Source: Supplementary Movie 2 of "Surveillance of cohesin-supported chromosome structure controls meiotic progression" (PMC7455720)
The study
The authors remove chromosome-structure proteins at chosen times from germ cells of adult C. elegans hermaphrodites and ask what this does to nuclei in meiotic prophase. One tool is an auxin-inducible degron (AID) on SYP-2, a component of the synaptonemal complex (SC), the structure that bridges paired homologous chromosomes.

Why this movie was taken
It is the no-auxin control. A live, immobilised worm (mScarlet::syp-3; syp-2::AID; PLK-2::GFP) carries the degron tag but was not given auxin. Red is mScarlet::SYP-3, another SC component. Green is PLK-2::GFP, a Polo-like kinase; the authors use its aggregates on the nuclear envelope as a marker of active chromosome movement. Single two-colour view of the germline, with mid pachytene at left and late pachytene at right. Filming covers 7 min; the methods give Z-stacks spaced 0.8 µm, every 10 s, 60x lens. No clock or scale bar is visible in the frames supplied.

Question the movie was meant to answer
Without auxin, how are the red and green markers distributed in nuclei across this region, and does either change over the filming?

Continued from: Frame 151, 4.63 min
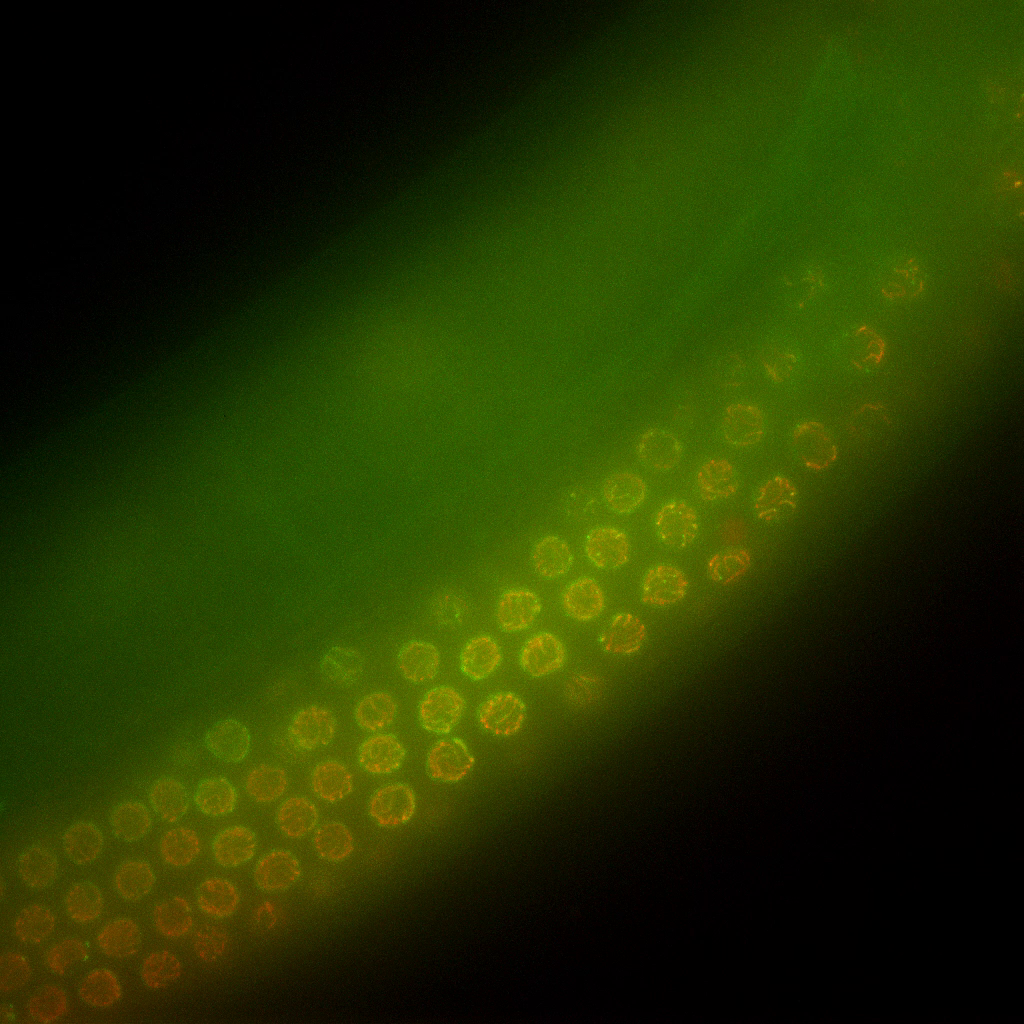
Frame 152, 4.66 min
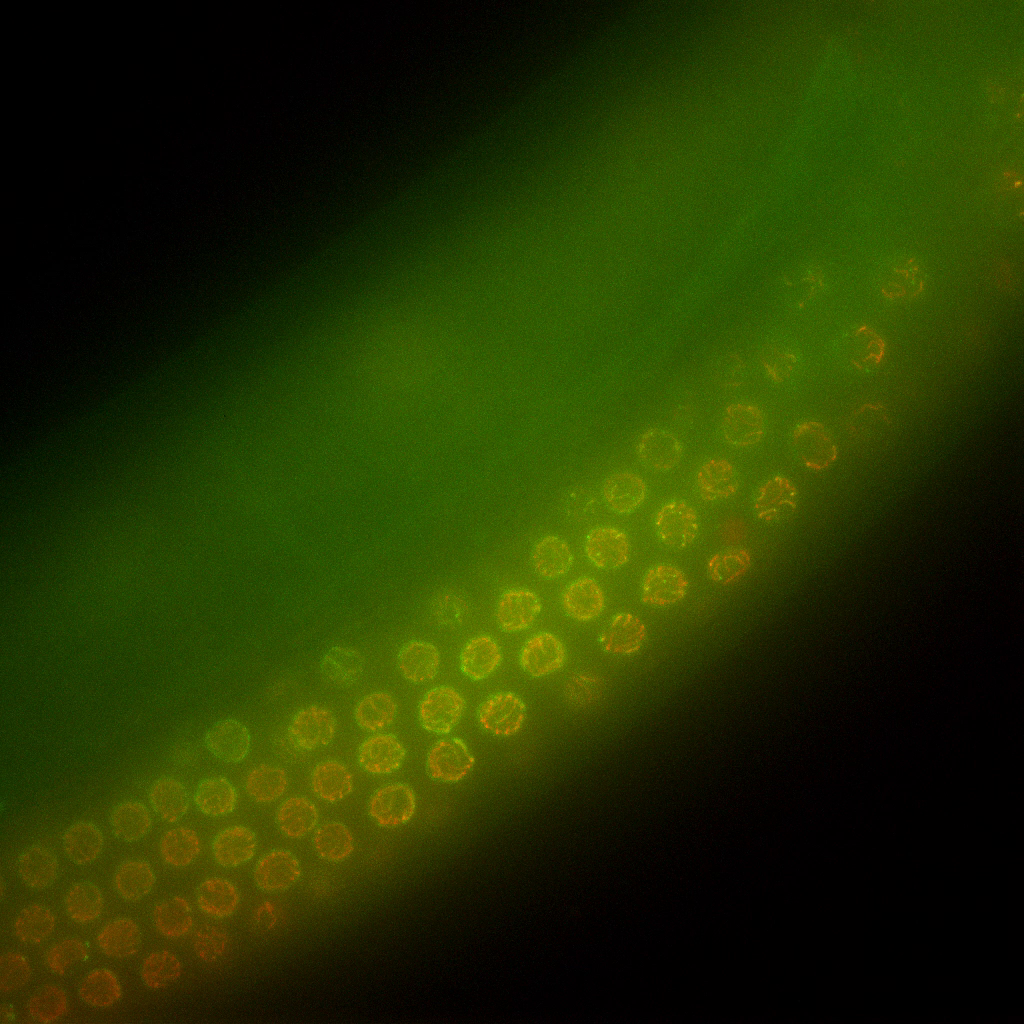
The germ cells did not visibly change. SYP-3 threads keep the same paths in every nucleus, including the late-pachytene ones with short segments, and PLK-2 keeps its rims, the envelope arc in the patch-bearing nucleus and the small edge foci near the mid-pachytene end.

This says little about how still the chromosomes are. The labels are only about two seconds apart, whereas the stacks were taken every 10 s, so both frames probably show the same time point. Even rapid chromosome movement would then go unseen, and the match should not be counted as further evidence for the quiet state. That case still rests on the SC threads staying continuous and the PLK-2 arc keeping its side of the envelope over the preceding minutes.

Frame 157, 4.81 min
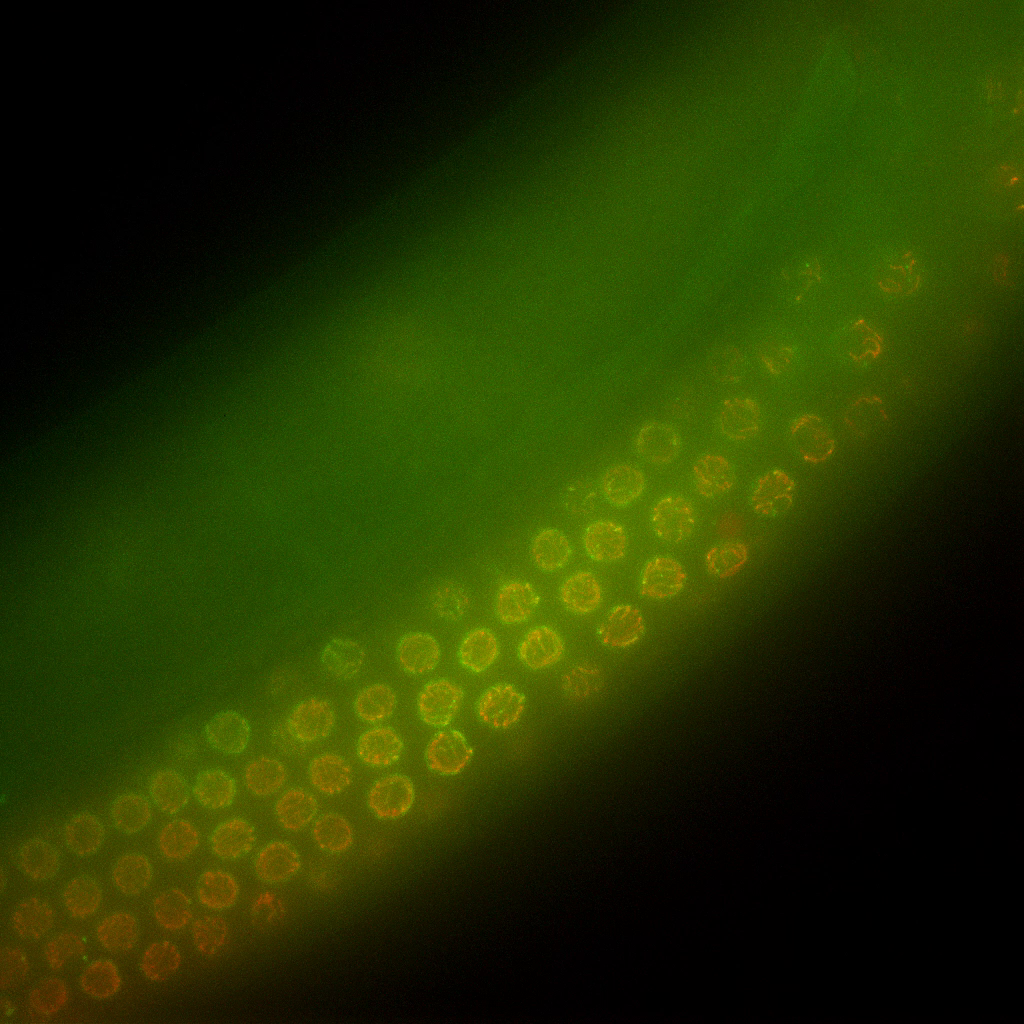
The germ cells keep their SC, while the whole gonad or worm makes one clear step: every nucleus is displaced together by about a fifth of a nuclear diameter, in unchanged neighbour order, in the last instant of this interval. The nuclei look the same before that because those frames repeat one time point, so there is only one real step in which to judge motion.

Across it, SYP-3 threads stay continuous, but their paths change more than in ordinary steps and in all nuclei at once. That fits a focal change accompanying the displacement better than independent chromosome pulling. In the patch-bearing nucleus the PLK-2 arc keeps both its side of the envelope and its strength. A neighbour farther toward late pachytene keeps a PLK-2 spot at its rim whose brightness has fluctuated this much before. The two foci of the crescent-shaped nucleus lie farther apart, at nearly half a nuclear diameter, which could be real movement or part of the same focal step. Aggregates do not build up along the row.

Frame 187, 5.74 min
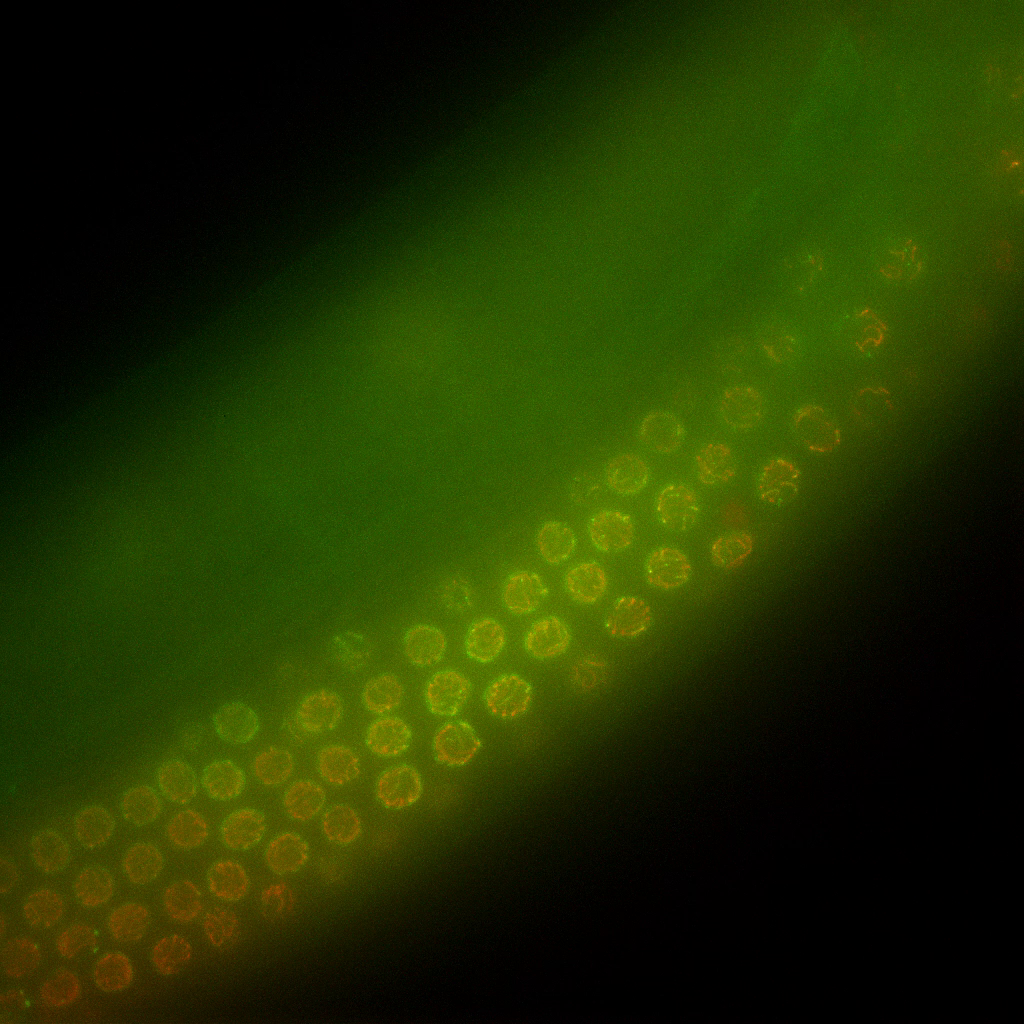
The pachytene germ cells keep their SC for another 56 seconds, while PLK-2 becomes less concentrated at the mid-row envelope arc. The arc stays on its side but loses about a third of its excess over the rest of the rim, more than the general fading of PLK-2 signal, so kinase may be leaving it or the patch may be tilting out of focus. SYP-3 still forms threads throughout the row. The upright bars in the mid-row nucleus have become more oblique and less regular, by slow sliding or a focal change as all the nuclei drift together. Threads look fainter in every nucleus, and the dimming is smooth and includes the out-of-focus haze, so bleaching explains it better than SC disassembly.

PLK-2 still outlines the envelopes and overlaps the threads. The crescent-shaped nucleus at the mid-pachytene end keeps its two foci between two-fifths and half a nuclear diameter apart, so they shift without meeting. Single PLK-2 spots also persist at the rim or beside threads in a few nuclei farther toward late pachytene, but they move little. With no row-wide build-up, active movement still appears limited to the mid-pachytene end.

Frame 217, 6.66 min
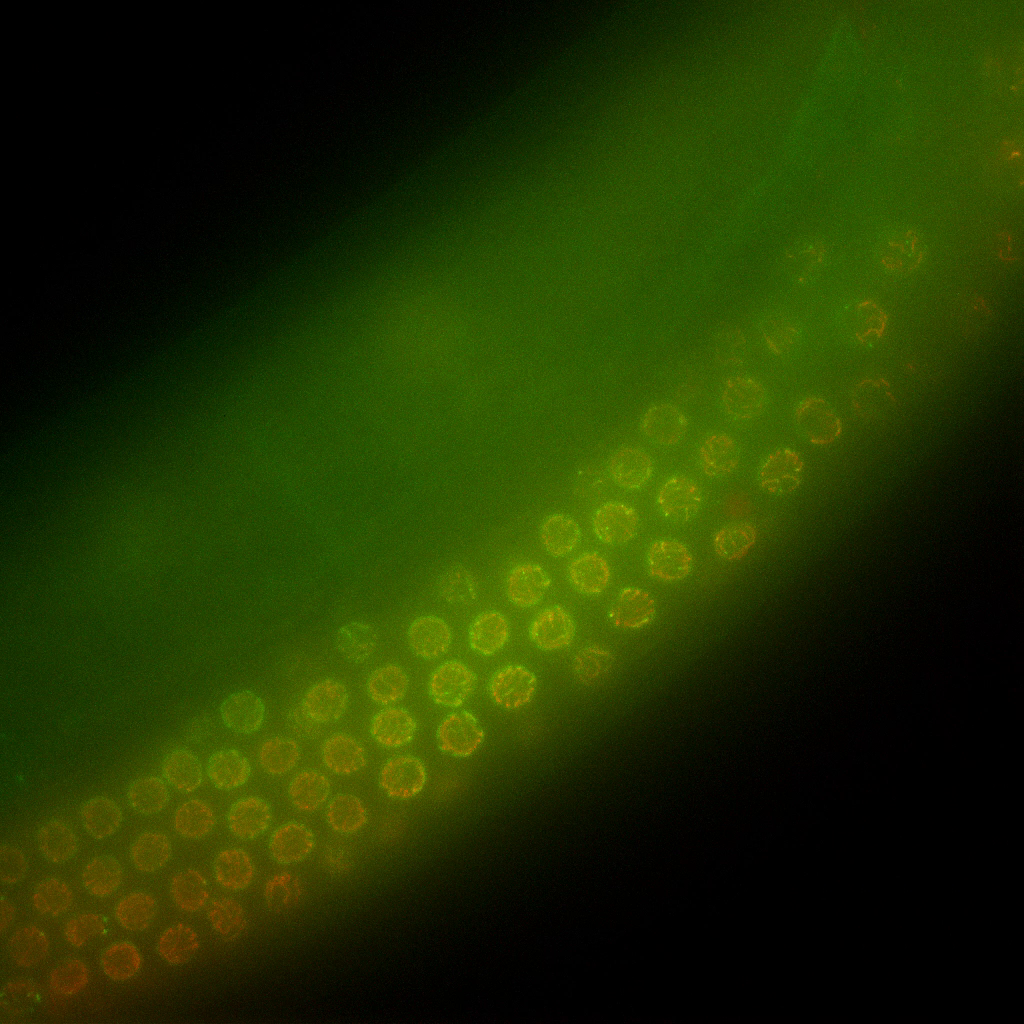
Most germ cells stay synapsed and quiet through this stretch. SYP-3 threads persist throughout the row, and the late-pachytene nuclei still show well-separated tracks. Thread paths change modestly in many nuclei, so slow sliding or rotation remains possible; the outer-edge bundle no longer turns appreciably. The nuclei also drift together in unchanged order, slightly farther at the mid-pachytene end, as expected if the worm or gonad bends a little.

PLK-2 keeps its rims and its overlap with the threads. In the crescent-shaped nucleus the two foci approach again, from nearly half to about a third of a nuclear diameter apart, so PLK-2 sites there remain mobile. A neighbour at the mid-pachytene end shows several foci as drift carries it into view. Aggregates are therefore commoner toward the younger nuclei, but they do not spread along the row.

Over nearly seven minutes, then, neither marker changes its overall distribution, which gives the baseline for SYP-2 depletion: quiet nuclei in most of the row, with a few still active at its mid-pachytene end. This control alone cannot show that SYP-2 maintains the quiet state.

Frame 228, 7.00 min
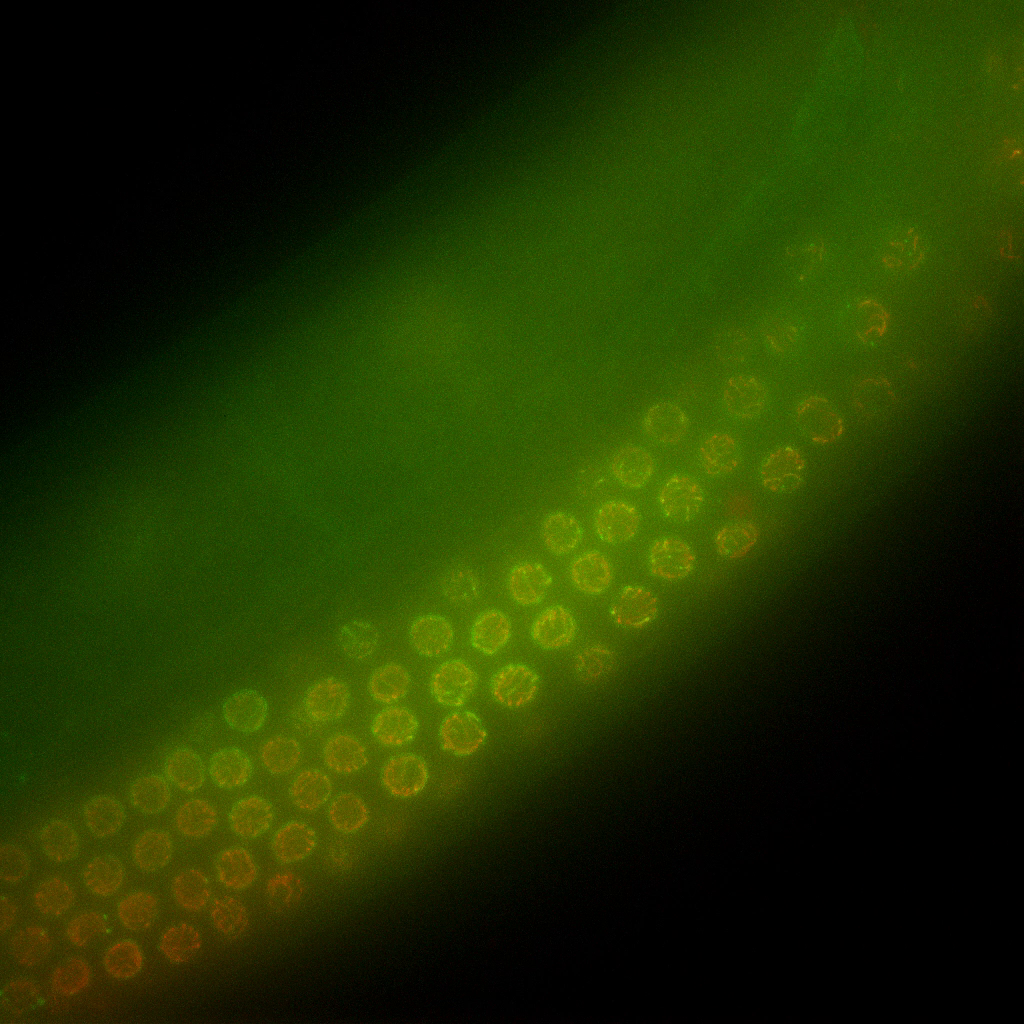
The pachytene germ cells end the recording much as they began, synapsed and mostly without vigorous chromosome movement. SYP-3 threads persist throughout the row, and most nuclei keep their overall thread layout. The nuclei take one small step together, in unchanged order, which again points to movement of the worm or gonad. Slight changes in thread paths come with that step, so focus could explain them as well as slow chromosome sliding.

PLK-2 still marks rims and threads, and one outer mid-row nucleus keeps an arc on the same side of its envelope, now weak. In the crescent-shaped nucleus at the mid-pachytene end both foci persist, about a third of a nuclear diameter apart, and the focus-bearing nuclei beside it keep theirs, so the aggregates have not dispersed. Only one new time point falls in these last 20 seconds, so brief, fast jerks could be missed. Aggregates remain local and show no row-wide build-up, consistent with low motor activity in most nuclei while SYP-2 is presumably still present.

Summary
C. elegans germ cells mature as they move along the gonad. In pachytene the SC holds homologous chromosomes together lengthwise. In earlier prophase, other work shows, PLK-2 gathers at chromosome ends on the nuclear envelope, where motors pull them; in pachytene it moves onto the SC [PMC5384771].

At 0.00 min nearly all mid- to late-pachytene nuclei looked synapsed, with continuous SYP-3 threads and PLK-2 on thin rims and along threads. That pattern held to 7.00 min. The exception was a nucleus at the mid-pachytene end with crescent-shaped SYP-3 and two PLK-2 foci. They lay a third to half a nuclear diameter apart, nearly merged at about 3.5–3.9 min, and separated again. Thread paths elsewhere changed modestly; a few nuclei turned by 25–35°, the rest little, and a focal change at about 4.6–4.8 min altered all nuclei together. A mid-row PLK-2 arc stayed on one side but weakened to about half. All nuclei drifted in unchanged order, so the gonad or worm moved. SYP-3 signal in the row dimmed smoothly by about 40%, haze included, as expected of bleaching.

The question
Without auxin, SYP-3 lies on threads in almost every nucleus in good focus, while PLK-2 forms a thin, patchy rim and overlaps threads. Relative to SYP-3, the rim is weaker toward late pachytene. Compact, moving envelope aggregates are confined to a few nuclei at the mid-pachytene end. Neither distribution changes consistently over 7 min: compare 0.00, 2.41, 4.81 and 7.00 min. SYP-3 bleaching makes PLK-2 rims relatively more conspicuous at the end, and drift brings more focus-bearing nuclei into view, but aggregates do not build up along the row.

The movie answers clearly for overall distribution, partly for fine dynamics: a new image only about every 10 s, drift and focus could hide brief jerks or small foci. SYP-2 is not imaged, and this control alone cannot show what its removal does.

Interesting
The crescent-shaped nucleus keeps two mobile PLK-2 foci from 0.00 to 7.00 min, while most neighbours have none. Their relative steps are about as large as those of PLK-2 aggregates in the transition zone of the same untreated strain, so its chromosome ends are probably still motor-driven. It may be delayed, with a chromosome still lacking synapsis or a crossover intermediate; other work links lasting aggregates to such unfinished tasks, and finds the last wild-type aggregate dissolving in mid pachytene [PMC3591285]. The movement is fairly certain; the cause is a guess. Labelling pairing centres (HIM-8, ZIMs), HTP-3 against SYP, and COSA-1 would test it.

The outer-edge nucleus turns by about 30° within five minutes, tracks and rim focus together, while the tissue turns by about 2°. Whole-nucleus rotation is likely; whether motors drive it is unknown. Marking the nuclear envelope and disrupting microtubules or dynein would tell.

The mid-row PLK-2 arc overlies SYP-3 at one side of the envelope and fades late. Chromosome ends may be clustered there, or PLK-2 may bind one patch of envelope. I am confident of its place, less of its fading, because focus varies. Imaging it with SUN-1 and pairing-centre markers, then photobleaching PLK-2, would separate stable clustering from kinase exchange.

SYP-3 relative to the PLK-2 rim rises toward late pachytene, though both are brightest mid-row, where illumination may be strongest. Kinase recruitment may change with progression, or depth and gut haze may contribute; confidence is low to moderate. Quantifying complete stacks from many gonads, with a histone marker as a depth control, would test it.

